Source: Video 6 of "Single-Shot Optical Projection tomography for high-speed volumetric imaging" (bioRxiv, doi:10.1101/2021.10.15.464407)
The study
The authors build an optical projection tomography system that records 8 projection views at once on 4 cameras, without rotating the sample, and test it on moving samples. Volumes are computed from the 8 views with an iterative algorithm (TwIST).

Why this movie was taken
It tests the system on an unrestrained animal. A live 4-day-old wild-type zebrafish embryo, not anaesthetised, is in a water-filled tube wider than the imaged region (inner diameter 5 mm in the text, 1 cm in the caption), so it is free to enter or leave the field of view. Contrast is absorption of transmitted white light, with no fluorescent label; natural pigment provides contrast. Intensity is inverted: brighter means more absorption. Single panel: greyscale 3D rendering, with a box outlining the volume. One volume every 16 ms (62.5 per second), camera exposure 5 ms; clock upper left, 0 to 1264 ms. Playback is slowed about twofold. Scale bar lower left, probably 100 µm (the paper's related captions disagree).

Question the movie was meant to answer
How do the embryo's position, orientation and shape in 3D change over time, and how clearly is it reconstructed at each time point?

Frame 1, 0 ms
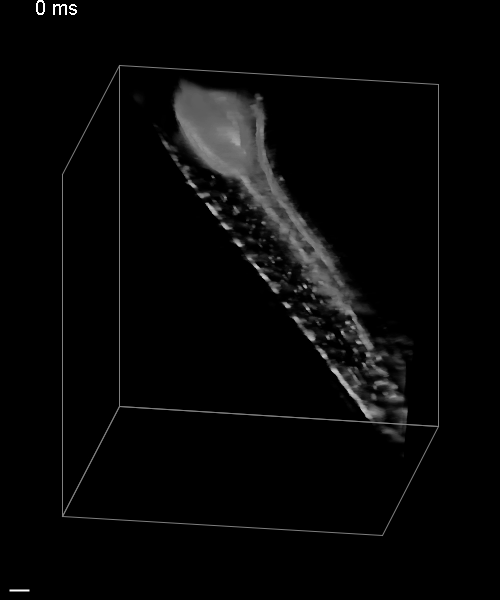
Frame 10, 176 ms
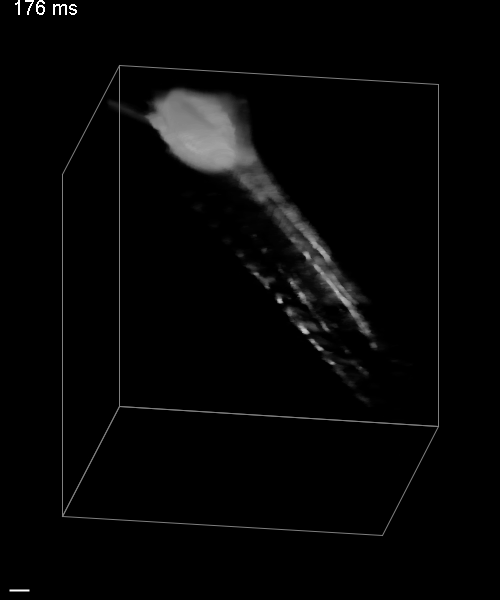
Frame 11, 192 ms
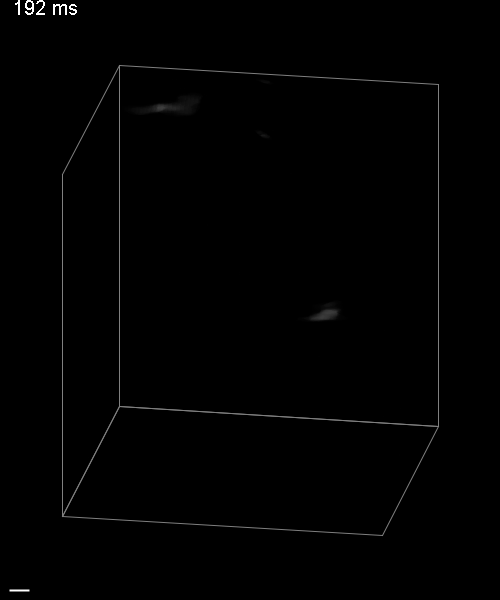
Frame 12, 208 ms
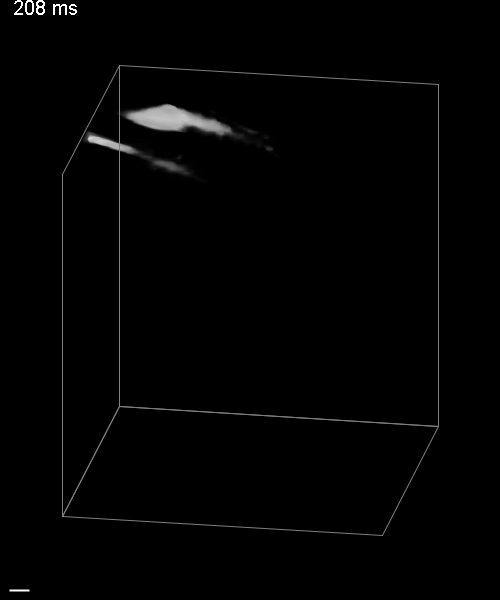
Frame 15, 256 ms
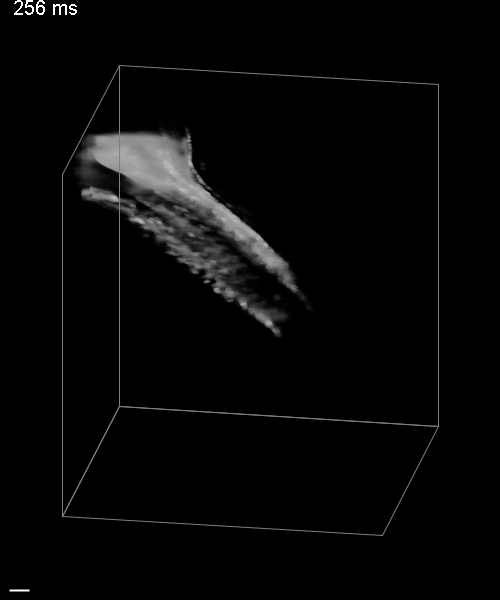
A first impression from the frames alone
The larva's back faces roughly the same laboratory direction throughout, although its heading nearly reverses three times. Seen in frames: the dorsal pigment lies on the same side of the gut and abdomen in the volume at 0, 256-352, 480-672, 720-752, 800, 1168 and 1232 ms, while the head end points one way, then the opposite way, and back again. The notes place most of the turning in depth. Inference: the large turns are rotations about one nearly fixed dorsoventral axis, so the animal keeps its roll reference while yawing violently. If the long axis of the volume is vertical in the laboratory (usual for a hanging tube, but not stated), the larva was swimming head-up and head-down while lying on its side. Established knowledge: larvae of this age normally keep the back up, and posture depends on the vestibular system and on swim bladder inflation, which happens around this age. So either the tube axis is horizontal and balance is well preserved, or this larva has an unusual side-lying posture. The notes treat roll only as small changes and do not raise this.

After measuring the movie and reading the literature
Turning fish larva keeps its back roughly sideways
In 5 of 5 well-measured moments from one recording of one zebrafish larva, its back pointed into the same half of space while its heading differed by up to 174 degrees, but the back shifted by 26 to 54 degrees at every step, so a held posture is not shown.

Two tests the claim needs came first. A nearly fixed turning axis came out against it: between successive good volumes the back moved 40, 54, 26 and 49 degrees while the heading moved 61, 86, 46 and 47. The direction of gravity could not be tested, because no passage, figure or supplement I read states it for the swimming data.

What is seen is smaller. One fixed rendering cannot give a 3D direction, so I used Videos 7 and 9, which show the same acquisition from other viewpoints, one with depth colour. A depth-cloud test related the views. I then fitted the dorsal stripe and gut lines at 0, 352, 672, 752 and 1232 ms. In 5 of 5 volumes the back points to the left half of the box. The dorsal vectors cluster (resultant 0.88) and the headings do not (0.37). Pairs of dorsal vectors still differ by 15 to 61 degrees. Two weaker estimates, at 400 and 992 ms, share the same half but lie about 50 degrees from the mean. The head pointed up at 0 and 352 ms and down in the other three, so one up-to-down switch was measured rather than three reversals.

The measurements have faults. The gut-to-back distance varied 2.5-fold, one line misfitted by 9 pixels, and the lines were picked by hand. Five volumes contain only three or four separate postures, and I ran no chance model.

The likely cause is ordinary, and inferred: larvae bend sideways, so fast turns run largely about the body's own back-to-belly axis, with added roll or tilt. Headings do lie within about 27 degrees of one plane. No balance sense is needed, and none is shown.

The side-lying idea is also inferred. The cameras' common axis is called vertical, and in the ink test the needle enters from the box top. If the swimming data share that up-direction, the back was 4 to 47 degrees below horizontal in 5 of 5 good volumes, and 4 degrees above in the two weak ones. If the volume is upside down, the larva was near upright at 0 and 352 ms but still rolled by 50 to 60 degrees at 672 and 1232 ms.

The source shows these postures in Figs 8 and 9 and says the embryo freely orients itself. The nearest paper opened, PMC10006170, describes roll righting in 6-day larvae and its failure after swim bladder deflation. What is left is a rough measurement in one 4-day animal. Known gravity, raw projections showing the swim bladder, and many turns in many larvae would decide it.

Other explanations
Causes of the clustering (with the best explanation, about 100%):
1. Chance: few postures (about 20%). For: 5 volumes hold only three or four separate postures. Not tested with a null model.
2. Active vestibular roll reference (about 8%). For: resultant 0.88. Against: the back moved 26-54 deg in 4 of 4 steps and is not back-up if box top is up; lateral bending predicts similar clustering.
3. Labelling or view artefact (about 12%). For: hand picks, gut-dorsal distance varies 2.5-fold, 9 px misfit at 0 ms, tail-only volumes ambiguous. Against: abdomen or gut identifiable in the five volumes; three views used.
Separate question, up-direction: volume upside down relative to gravity (about 25%). For: roll from upright would then be about 4 and 26 deg at 0 and 352 ms, near normal. Against: ink needle from the top; about 62 and 53 deg of roll would remain at 672 and 1232 ms. At 752 ms the body is near vertical and roll is ill-defined.

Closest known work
PMC10006170 (opened by keyword): nearest. 6 dpf larvae recover from imposed roll tilts by a slight vestibular bend reflex; swim bladder-deflated fish could not recover. Same: roll posture of larval zebrafish. Different: known gravity, slow imposed tilt, several fish, no fast free turns. Left as new: only a rough 3D dorsal direction at 5 moments in one 4 dpf larva.
Not opened, abstracts only: PMC10151581 (zebrafish vestibular review); PMC10849565 (larvae that lose swim bladder volume, pitch strategy); PMC4713831 (multi-camera 3D fish tracking including orientation). Two searches found no paper plotting the dorsal vector of a side-lying 4 dpf larva in fast turns; this is a thin search.

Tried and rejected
Videos 6 and 7 alone: viewing lines only about 14 deg apart once mapped, too little depth. Line-only fit: favoured another Video 9 mapping (rms 4.2 vs 4.7 px), overruled by the depth-cloud test in 8 of 9 volumes. 832, 896 and 1136-1168 ms: not fitted, because dorsal identity or overlapping colours were ambiguous. Swim bladder: could not be judged. A fixed dorsoventral turn axis: rejected by the step-by-step changes in a check. Three measured reversals: not established.

